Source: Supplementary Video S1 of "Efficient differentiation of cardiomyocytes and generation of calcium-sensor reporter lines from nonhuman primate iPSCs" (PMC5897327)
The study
The authors make integration-free iPSCs from rhesus CD34+ blood stem/progenitor cells, test chemically defined conditions for turning them into heart muscle cells, and examine the cells' markers, electrical activity, calcium signals and engraftment in mouse hearts.

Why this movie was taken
It accompanies the comparison of mesoderm-inducing treatments. The text cites it for cultures given BMP4, Activin A and FGF2 (10 ng/ml each) for 3 days; the protocol then uses the Wnt inhibitor IWP2. The movie shows a living culture of rhesus iPSC-derived cardiac cells in one greyscale transmitted-light panel (phase-contrast appearance), with no fluorescent marker visible and no drug mentioned. The exact iPSC line, day of differentiation and coating are not stated. No clock or scale bar is visible in the supplied frames; frame interval and pixel size are not given for this movie.

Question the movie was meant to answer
Do the cells in this culture show any movement, and if so, where in the field, with what timing, and how alike across the field?

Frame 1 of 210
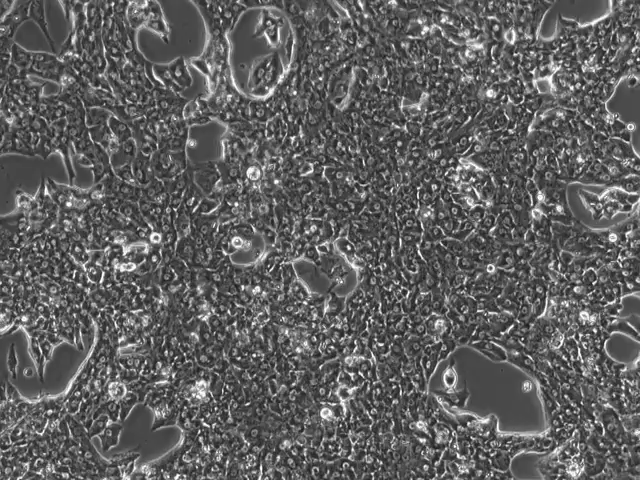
The rhesus iPSC-derived cells have grown into a nearly continuous, tightly packed sheet, the arrangement in which cardiomyocytes can couple mechanically and electrically. Many cells show a rounded nucleus and short, bright borders. Smooth-edged, cell-free gaps interrupt the sheet, some crossed by thin cell strands or holding a few isolated cells; the taut, curved margins suggest that the sheet is under tension and has probably pulled back from these areas, although incomplete growth could leave similar holes. Round, refractile cells and granular clusters on the sheet are probably dying or loosely attached cells, common in directed differentiation.

BMP4, Activin A and FGF2 push pluripotent cells toward mesoderm, and later Wnt inhibition by IWP2 favours cardiac fate. In cardiomyocytes generally, an action potential opens L-type calcium channels, calcium release from the sarcoplasmic reticulum amplifies the signal, and troponin-regulated sarcomeres shorten; gap junctions pass excitation to neighbours. Spontaneous pacemaking lets immature cells beat unstimulated.

The movie tests whether this sheet moves, and whether the motion is rhythmic, local or shared. One still image cannot show contraction or cell identity: phase contrast resolves no sarcomeres here, and non-cardiac cells may be present. The gap margins and strands should be sensitive indicators of any pull.

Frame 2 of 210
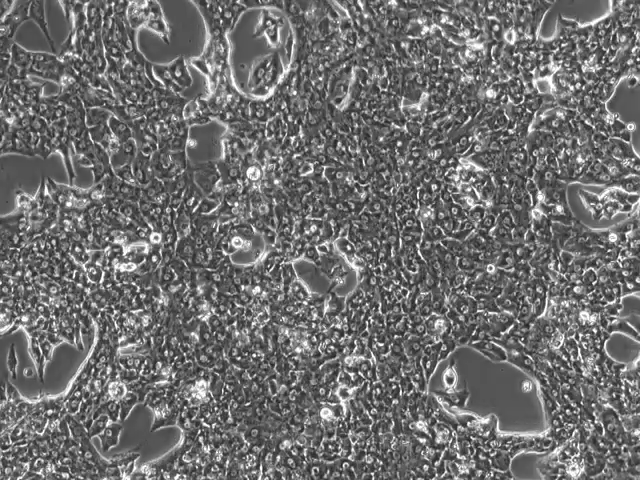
The sheet shows no resolvable contraction over this single frame step. Gap margins, the thin strands crossing them and the rounded cells on the sheet all keep their positions, including around the square-edged gap and its neighbours, where a pull on the free edges should show most easily. Slight differences in fine texture are no larger than frame-to-frame noise, so they are not evidence of shortening.

This stillness does not show that the cells cannot beat. Spontaneously active cardiomyocytes in general spend part of each cycle relaxed, with cytosolic calcium low and few myosin cross-bridges attached, and this pair of frames could fall in such a pause. The step may also be too short to catch the start of a twitch, or this area may contain few contractile cells. For now, these positions provide a provisional reference for later displacement, although two frames cannot establish that the sheet is fully relaxed.

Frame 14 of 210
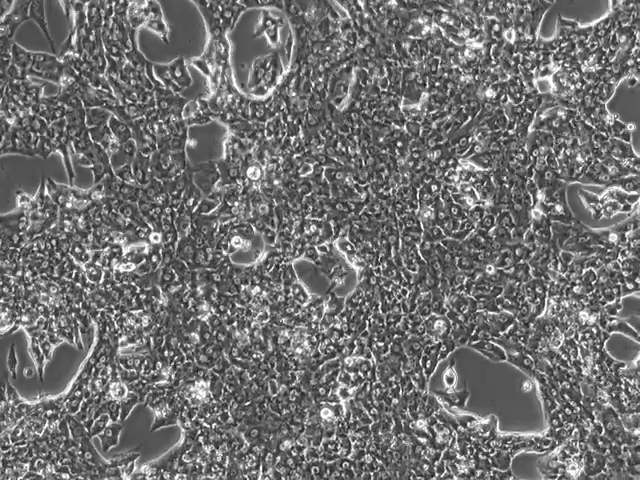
The sheet contracts as a travelling wave, the first beat in this movie. It lies still through frame 4, then tissue around the large gap starts to move at frame 5. The small round cell between the central and large gaps is carried furthest toward the large gap by frame 6, the bright round cell beside the square-edged gap by frame 8, and the diagonally opposite corner last, at about frames 9–10. Each cell first moves toward the side already shortening and springs back within two or three frames.

That sequence fits excitation passing from cell to cell, probably through gap junctions: shortening cardiomyocytes stretch the resting tissue ahead by under 1% in area, then that tissue shortens by about 1% in turn. A purely elastic pull would spread almost at once and leave no local shortening behind it.

The square-edged gap's notched side draws back into the sheet and straightens by frame 8, and stays so to frame 14. The straightened edge is therefore the contracted shape, with cross-bridges holding tension. Cells on bare ground, such as the spindle-shaped one inside the large gap, stay put, which excludes stage movement.

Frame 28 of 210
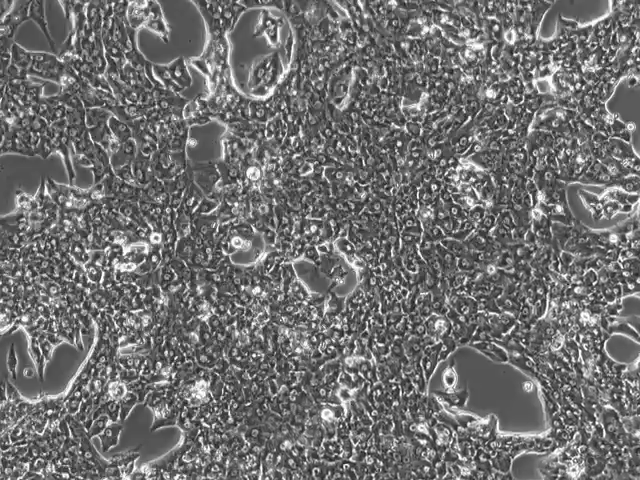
The sheet relaxes, and the release travels the same way as the contraction did. Tissue near the large gap lets go first, so the small round cell is drawn away from the large gap, toward the tissue still shortened, and lies furthest that way at about frames 16–17. The centre follows at about frame 17 and the far corner at about frame 20. The square-edged gap regains its notch between frames 16 and 19, as its cardiomyocytes presumably clear calcium and detach their cross-bridges.

At each place the reverse displacement peaks about 10–11 frames after the forward one, so every patch probably holds its contraction for a similar time. Cells that were activated first are also first to relax.

The sheet then lies almost motionless from about frame 23 to frame 27, back at its starting shape, which identifies the notched outline as the resting one. Migration would not restore it. At frame 28 tissue around the large gap begins to move again, so a second beat is entering from the same side, 23 frames after the first.

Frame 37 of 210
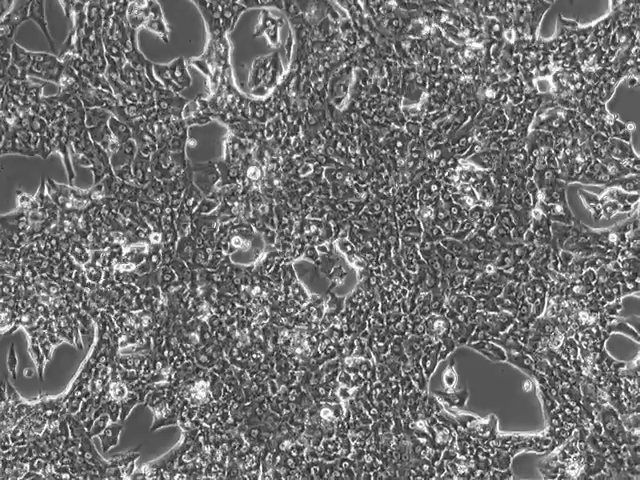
The second contraction wave crosses the sheet along the same path as the first. The small round cell between the central and large gaps is carried toward the large gap by frame 29, the bright round cell beside the square-edged gap by frames 30–31, and the far corner at about frame 32. The square-edged gap's notched side draws back and straightens at frame 31 and stays straight to frame 37.

Repeating both direction and order argues that one pacemaking site, probably beyond the field on the large-gap side, triggers the whole sheet through coupled cells. Separate patches firing on their own would not be expected to keep the same sequence. Nearly all the intact tissue takes part, although each point moves only a fraction of a cell width, so the pull is easy to miss by eye.

By frames 36–37 the small round cell starts back past its resting place, so tissue nearest the source is already relaxing while the square-edged gap remains contracted. One interval of 23 frames does not yet establish rhythm, and without a clock it cannot be turned into a rate.

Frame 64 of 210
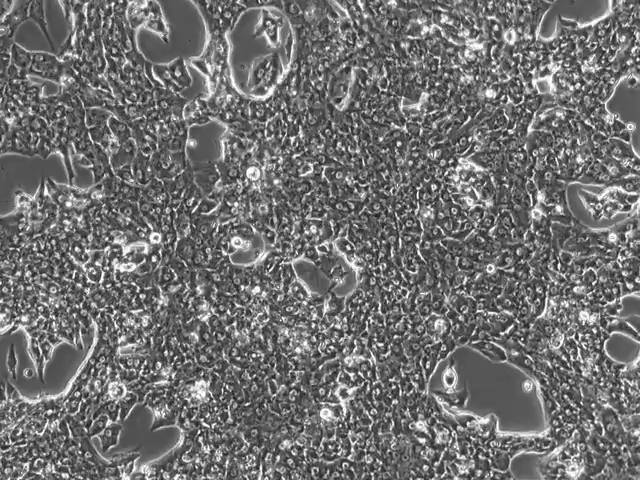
The sheet finishes relaxing and then makes a third complete beat. The release passes the large-gap side at about frame 39 and the far corner by frame 43, and the square-edged gap has its notch back by frame 42. The sheet hardly rests before the next wave enters beside the large gap at frame 45. The small round cell is carried out at frame 46, the cell beside the square-edged gap at frame 48 and the far corner at about frame 49, the same order as before.

This beat arrives about 17 frames after the last, whereas the previous interval was 23. The contraction itself is not shortened to match: reverse displacement again peaks 10–11 frames after the pull, passing from the large-gap side at about frame 55 to the far corner at frame 60. Mainly the resting phase has shrunk, which suggests that the pacemaker fired early while the contractile cycle of the working cells stayed the same.

The square-edged gap regains its notch by about frame 59 and the sheet is quiet by frames 62–64. The small round cell's quick return around frames 47–50 is the tissue around it beginning to shorten, not relaxation.

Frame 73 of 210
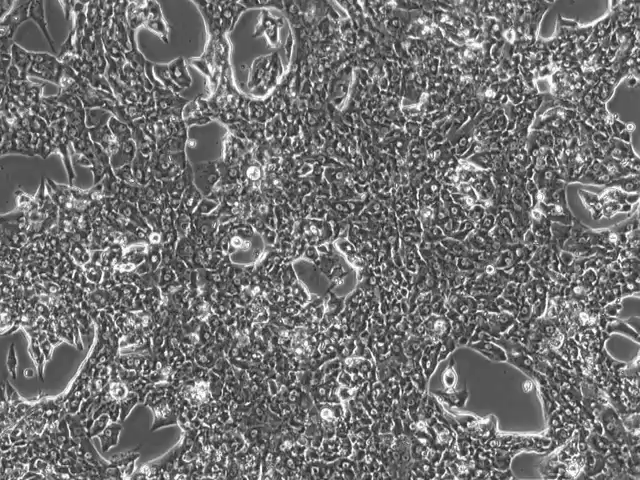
A fourth contraction wave crosses the sheet. Everything is still at frame 65, then tissue around the large gap moves at frame 66 and the small round cell between the central and large gaps is carried toward the large gap at frame 67. The centre follows at about frame 68, the bright round cell beside the square-edged gap at frame 69 and the far corner at about frame 70. The square-edged gap's notched side draws back and straightens at frame 69 and is still straight at frame 73.

Four beats with one direction and one order make conducted excitation from a single dominant source the best explanation, with gap junctions the likely link between cells. The interval is close to 21 frames, between the earlier 23 and 17, so the beating is rhythmic but not strictly even.

By frame 73 the round cells have come most of the way back, while the free edge stays retracted. The fast excursion marks the passing front, and the held edge marks sustained shortening behind it, with calcium presumably still high.

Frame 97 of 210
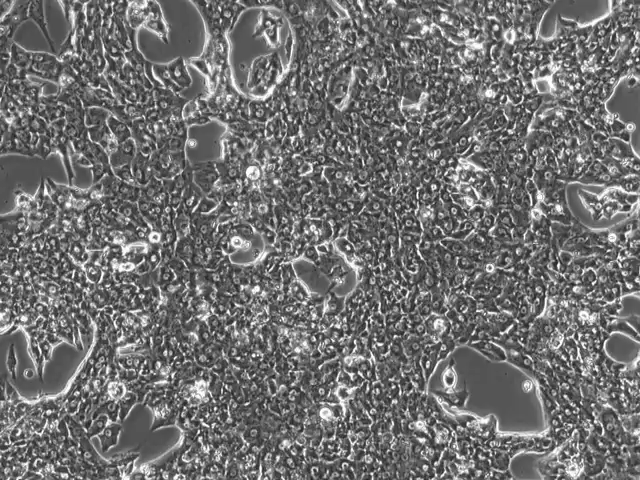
The sheet relaxes from the fourth beat, then goes through a whole fifth beat. The release sweeps from the large-gap side at about frame 77 to the far corner by frame 81, and the square-edged gap has its notch back by frame 79. A new wave enters beside the large gap at frame 82; the small round cell is carried out at frames 83–84, the cell beside the square-edged gap at frame 85 and the far corner at about frame 87. The notched side straightens at frame 86 and returns from about frame 93 to frame 96, as relaxation again spreads along the same path.

The interval is only about 17 frames, so this wave begins as soon as the previous relaxation ends. The hold is unchanged, about 10–11 frames from pull to release at each place. Working cardiomyocytes therefore appear to complete a cycle of similar length each time, and the variation lies in how soon the pacemaker fires again.

Each place takes part in its turn, which explains why neighbouring gaps do not move together without calling on independent patches.

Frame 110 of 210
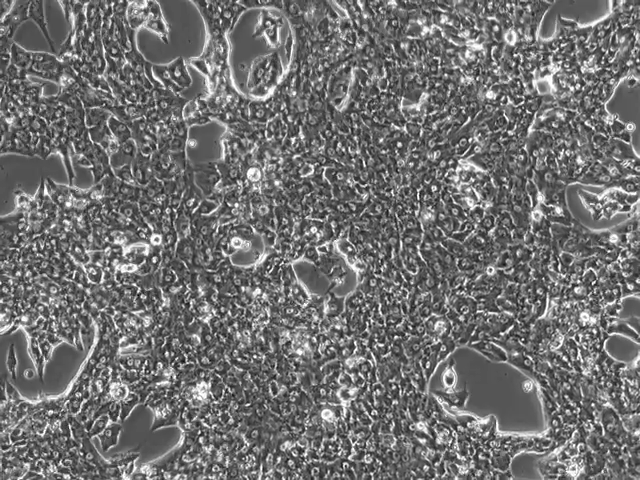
The sheet rests, then begins its sixth beat. Relaxation finishes soon after frame 98 and almost nothing moves from about frame 101 to frame 106, the longest pause so far. Resting cardiomyocytes would have low calcium and few attached cross-bridges, while the pacemaking cells drift slowly back toward threshold.

Tissue around the large gap moves at frames 107–108. The small round cell between the central and large gaps reaches its furthest point toward the large gap at frame 109, and the bright round cell beside the square-edged gap is being carried the same way by frame 110, when that gap's notched edge just starts to draw back. The far corner has hardly moved, so the front is partway across.

Many rounded cells shift in a similar direction because the advancing contraction drags resting tissue toward it. Cells attached to bare ground in the large gap stay put, so neither stage drift nor rocking in the medium explains the motion. The interval since the previous wave is about 25 frames, matching the longer rest.

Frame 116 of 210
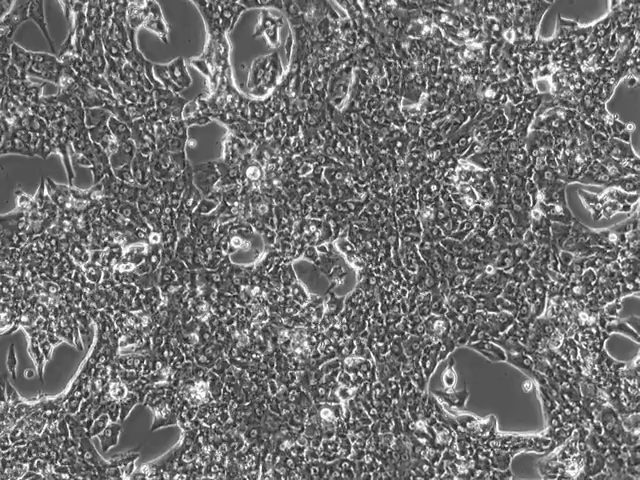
The sixth contraction wave completes its crossing and the sheet holds its shortened state. The far corner beyond the square-edged gap is pulled toward the advancing front at about frames 111–112, the last part of the field to move. The square-edged gap's notched side straightens at frame 111 and stays straight to frame 116.

The round cells now spring back: the small one between the central and large gaps by about frames 111–112, the bright one beside the square-edged gap by about frames 112–113. This is not yet relaxation. As the front passes, cells around each passenger begin to shorten too, so the one-sided pull is replaced by tension on all sides and the passenger returns near its starting place.

Free edge and round cells thus report different things. The round cells mark the moment the front goes by, and the edge, with nothing pulling from the open side, shows how long the cardiomyocytes stay contracted.

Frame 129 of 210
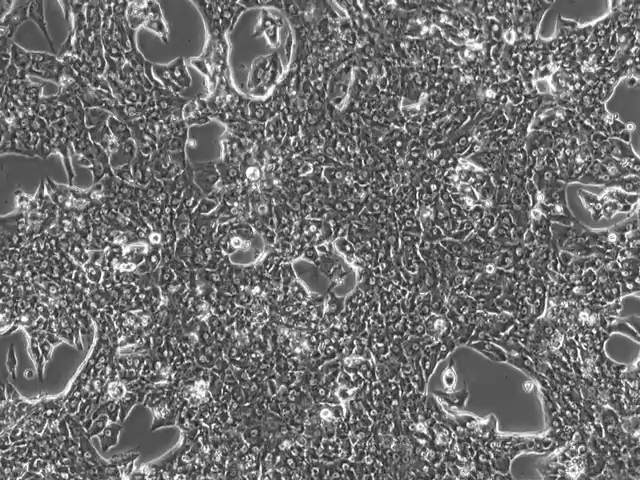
The sheet relaxes in sequence, rests, and then begins another beat. The large-gap side lets go first: the small round cell is drawn past its resting place, away from the large gap, furthest at about frames 119–120. The centre follows at about frame 120 and the far corner at about frame 123. The square-edged gap starts to regain its notch at about frame 118 and has it fully by frame 121.

The reverse motion fits cardiomyocytes on the large-gap side clearing calcium and detaching cross-bridges while cells further along are still short, so the relaxed tissue is briefly stretched toward them. Relaxation therefore repeats the order of activation, as expected if each cell's contraction lasts a similar time.

The sheet is nearly still from about frame 125 to frame 128, in its starting shape. At frame 129 the large gap's straight-sided corner is tugged outward again, so a seventh wave is entering from the same side, 21–22 frames after the sixth.

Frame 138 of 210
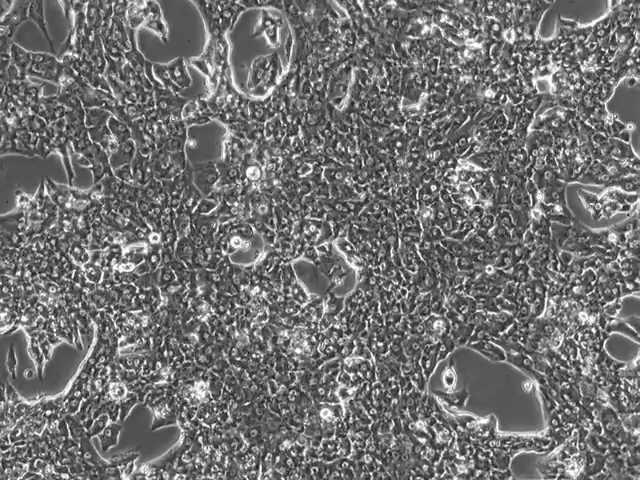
The seventh contraction wave crosses the sheet. The small round cell between the central and large gaps is carried toward the large gap by frames 130–131, the bright round cell beside the square-edged gap by frame 132, and the far corner by about frames 133–134. The square-edged gap's notched side draws back at frames 132–133 and stays straight to frame 138. Around the large gap, the straight-sided corner and the opposite margin shift slightly inward once the front has gone by.

Cardiomyocytes at each place are probably shortening as calcium rises, first stretching the tissue ahead and then holding tension. Fine cell detail beside the central gap smears at frame 132 just as the front reaches it, so fast tissue motion contributes to the blur.

The path and the hold match the earlier beats, which makes a single repeating source more likely than patches with their own rhythm. By frame 138 the free edges are still contracted, while the small round cell has nearly come back to its resting place.

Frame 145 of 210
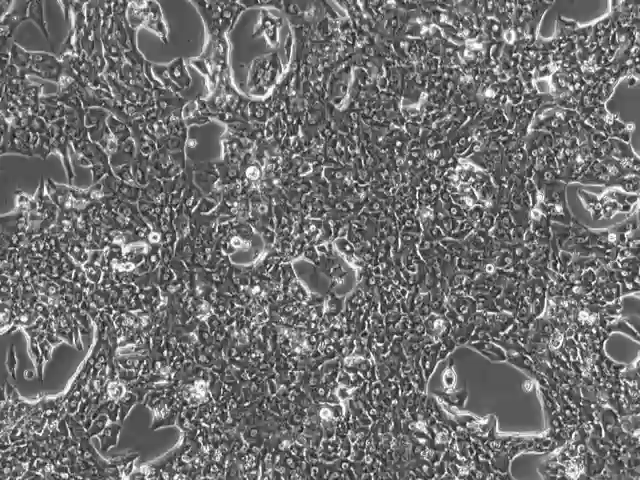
The sheet relaxes and is re-excited almost at once. The release passes the large-gap side at about frame 140, the centre at frame 142 and the far corner at frame 144. The small round cell is drawn away from the large gap, furthest at about frames 141–142, and the square-edged gap regains its notch gradually between about frames 139 and 143, as its cardiomyocytes probably clear calcium and let cross-bridges detach.

There is hardly any rest. By frame 145 tissue around the large gap is moving toward the source side again, while the far corner has only just finished relaxing. The cells near the source have therefore recovered their excitability soon after relaxing, and the next pacemaker impulse has come early, about 17 frames after the last.

Fine texture is also redrawn at frame 145, but the edge had already returned before that, so the recoil is not produced by the refresh.

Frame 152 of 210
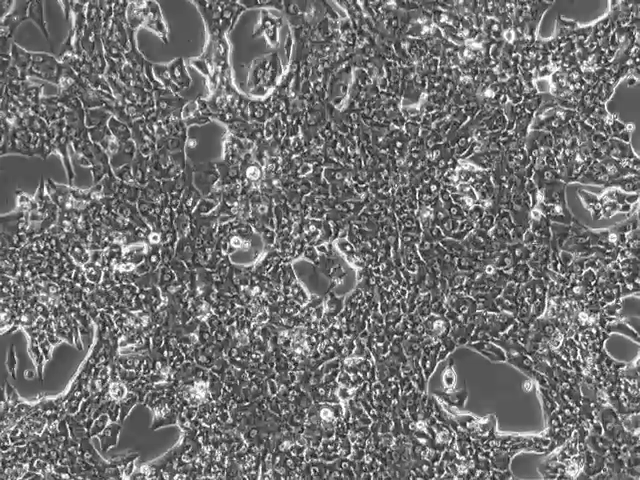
The eighth contraction wave crosses the sheet. The small round cell between the central and large gaps is carried toward the large gap by frame 147, the bright round cell beside the square-edged gap by frame 149, and the far corner at about frame 150. The square-edged gap's notched side draws back at frame 149 and stays straight to frame 152, with cross-bridges presumably holding tension.

Nearly all intact tissue is displaced as the front passes. The spindle-shaped cell on bare ground in the large gap does not move, and the round cell inside the smaller central gap moves little; firm attachment to the dish, or the lack of contractile neighbours, would explain that.

Although this wave followed the previous one closely, its displacement and crossing time look much the same as before. The tissue had evidently recovered enough to conduct and contract normally. A very premature beat would be expected to travel more slowly or contract more weakly, and neither is seen.

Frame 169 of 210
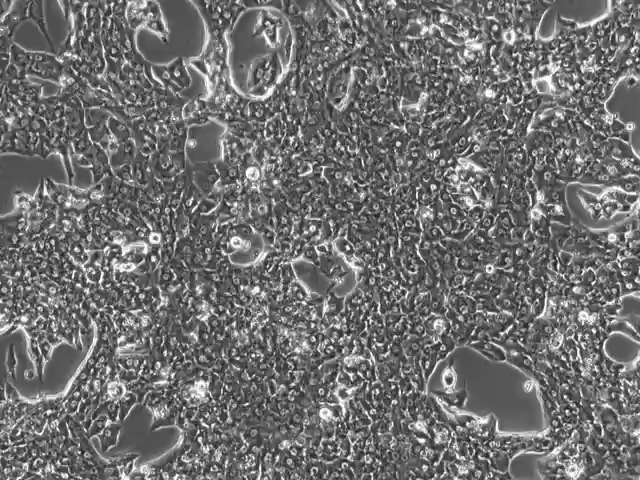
The sheet relaxes from the eighth beat and then rests. The release moves from the large-gap side at about frame 156–157 through the centre at about frame 159 to the far corner at about frame 160–161. The square-edged gap regains its notch between about frames 156 and 159, and the small round cell, drawn away from the large gap at frames 157–158, drifts back to its resting place by frame 162. As before, the tissue activated first relaxes first.

From about frame 163 to frame 168 nothing measurable moves. This is diastole, with relaxed cardiomyocytes and, presumably, pacemaking cells depolarising slowly toward the next impulse. The return to the same outline after every beat shows that the sheet recoils elastically and is not being remodelled.

At frame 169 the tissue beside the large gap shifts very slightly toward the source side, probably the first sign of a ninth beat. The sharper look of the rest of the sheet at that frame is an image refresh and carries no motion.

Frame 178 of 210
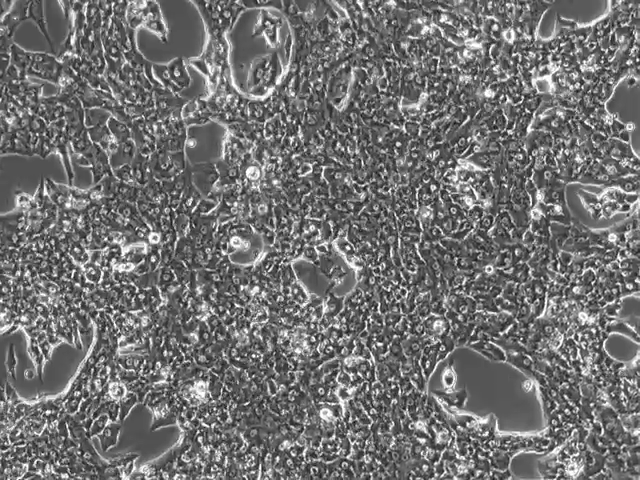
The ninth contraction wave crosses the sheet. The large gap's straight-sided corner is first tugged outward at frame 170, the small round cell between the central and large gaps is carried the same way at frames 171–172, the bright round cell beside the square-edged gap at frame 173, and the far corner at about frame 175. The square-edged gap's notched side straightens at frames 173–174 and stays so to frame 178, while the large gap's corner now lies drawn in.

The corner's outward-then-inward path fits two stages of the same beat. Cardiomyocytes nearer the source shorten first and pull the edge toward them; then those around the gap shorten and hold it the other way.

The square-edged gap changes a few frames after the large gap, with the tissue between them moving in turn. This ordered delay fits conducted excitation, although it is the mechanical front that is visible here, not voltage or calcium. The wave comes 24–25 frames after the last, following a long rest.

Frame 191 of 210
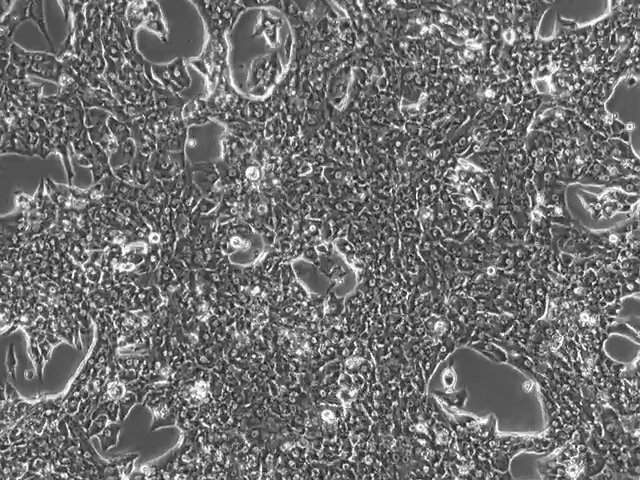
The sheet relaxes from the ninth beat, rests briefly and starts a tenth. The release travels from the large-gap side at about frame 181 to the far corner at about frame 185, and the square-edged gap has its notch back by frames 183–184. The sheet is almost still at frames 187–189.

At frame 190 tissue beside the large gap moves, and by frame 191 the small round cell and other rounded cells between the central and large gaps have been carried strongly toward the large gap. The cells near the square-edged gap have not moved yet, and its notch remains. This is the wave caught partway: cardiomyocytes on the large-gap side are shortening while those further along are still resting and are being stretched.

The contrast between moving and still tissue therefore comes from timing within one beat, not from patches out of step. The interval since the ninth wave is 19–20 frames, within the range already seen.

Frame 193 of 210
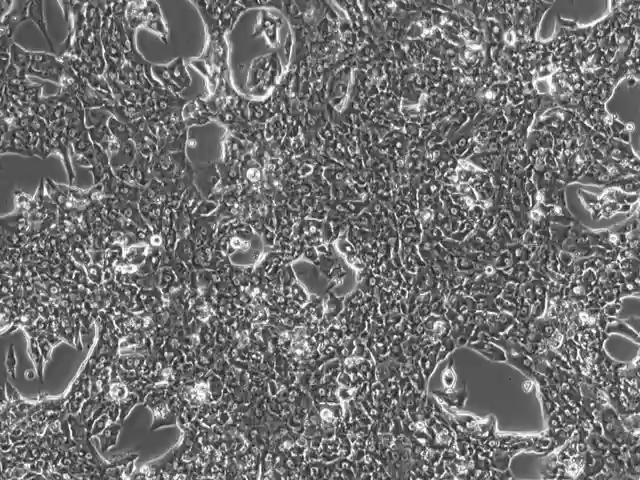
The tenth contraction wave passes the middle of the sheet. At frames 192–193 the bright round cell beside the square-edged gap, and tissue beyond it, are carried toward the large-gap side, and the square-edged gap's notched side straightens at frame 193. At the same moment the round cells between the central and large gaps, displaced at frame 191, are coming back.

Cells on the two sides of the central gap therefore approach each other, but they are at different stages of the same wave. On the square-edged-gap side, resting tissue is still being pulled toward the advancing front. On the large-gap side, the cardiomyocytes around the passengers have begun to shorten as well, so the one-sided pull has ended and the passengers spring back while the tissue stays contracted.

Opposing directions exclude stage drift, and no separate centre of contraction around the central gap is needed. The fine texture is redrawn at frame 193, yet the cells near the square-edged gap were already moving at frame 192.

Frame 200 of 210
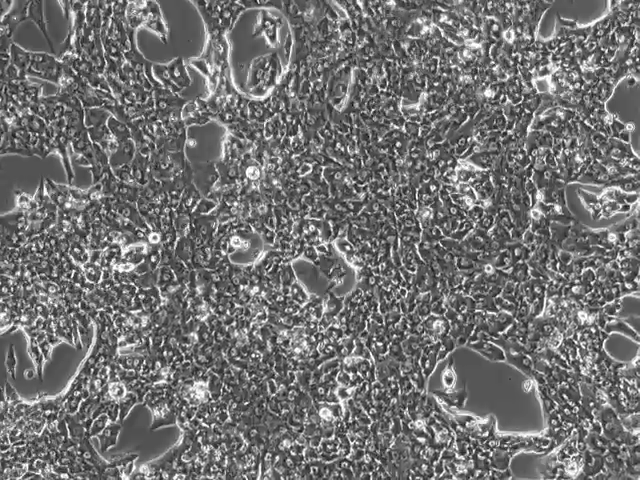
The tenth wave leaves the field and the sheet holds its contraction. The far corner beyond the square-edged gap is displaced last, at about frame 194, and the bright round cell there springs back between frames 193 and 195. That return marks local shortening, not relaxation: the square-edged gap's notched side stays straight through frame 199 and has begun to give way only slightly at frame 200, and the surrounding tissue remains compressed.

The cardiomyocytes behind the front therefore keep tension for several frames after the passengers have stopped moving, presumably while calcium stays high enough to keep troponin switched on.

By frames 199–200 the small round cell between the central and large gaps has come back to its resting place and starts to be drawn beyond it. Tissue nearest the source is thus beginning to let go while the square-edged gap is still largely contracted, the same order in which the two were activated.

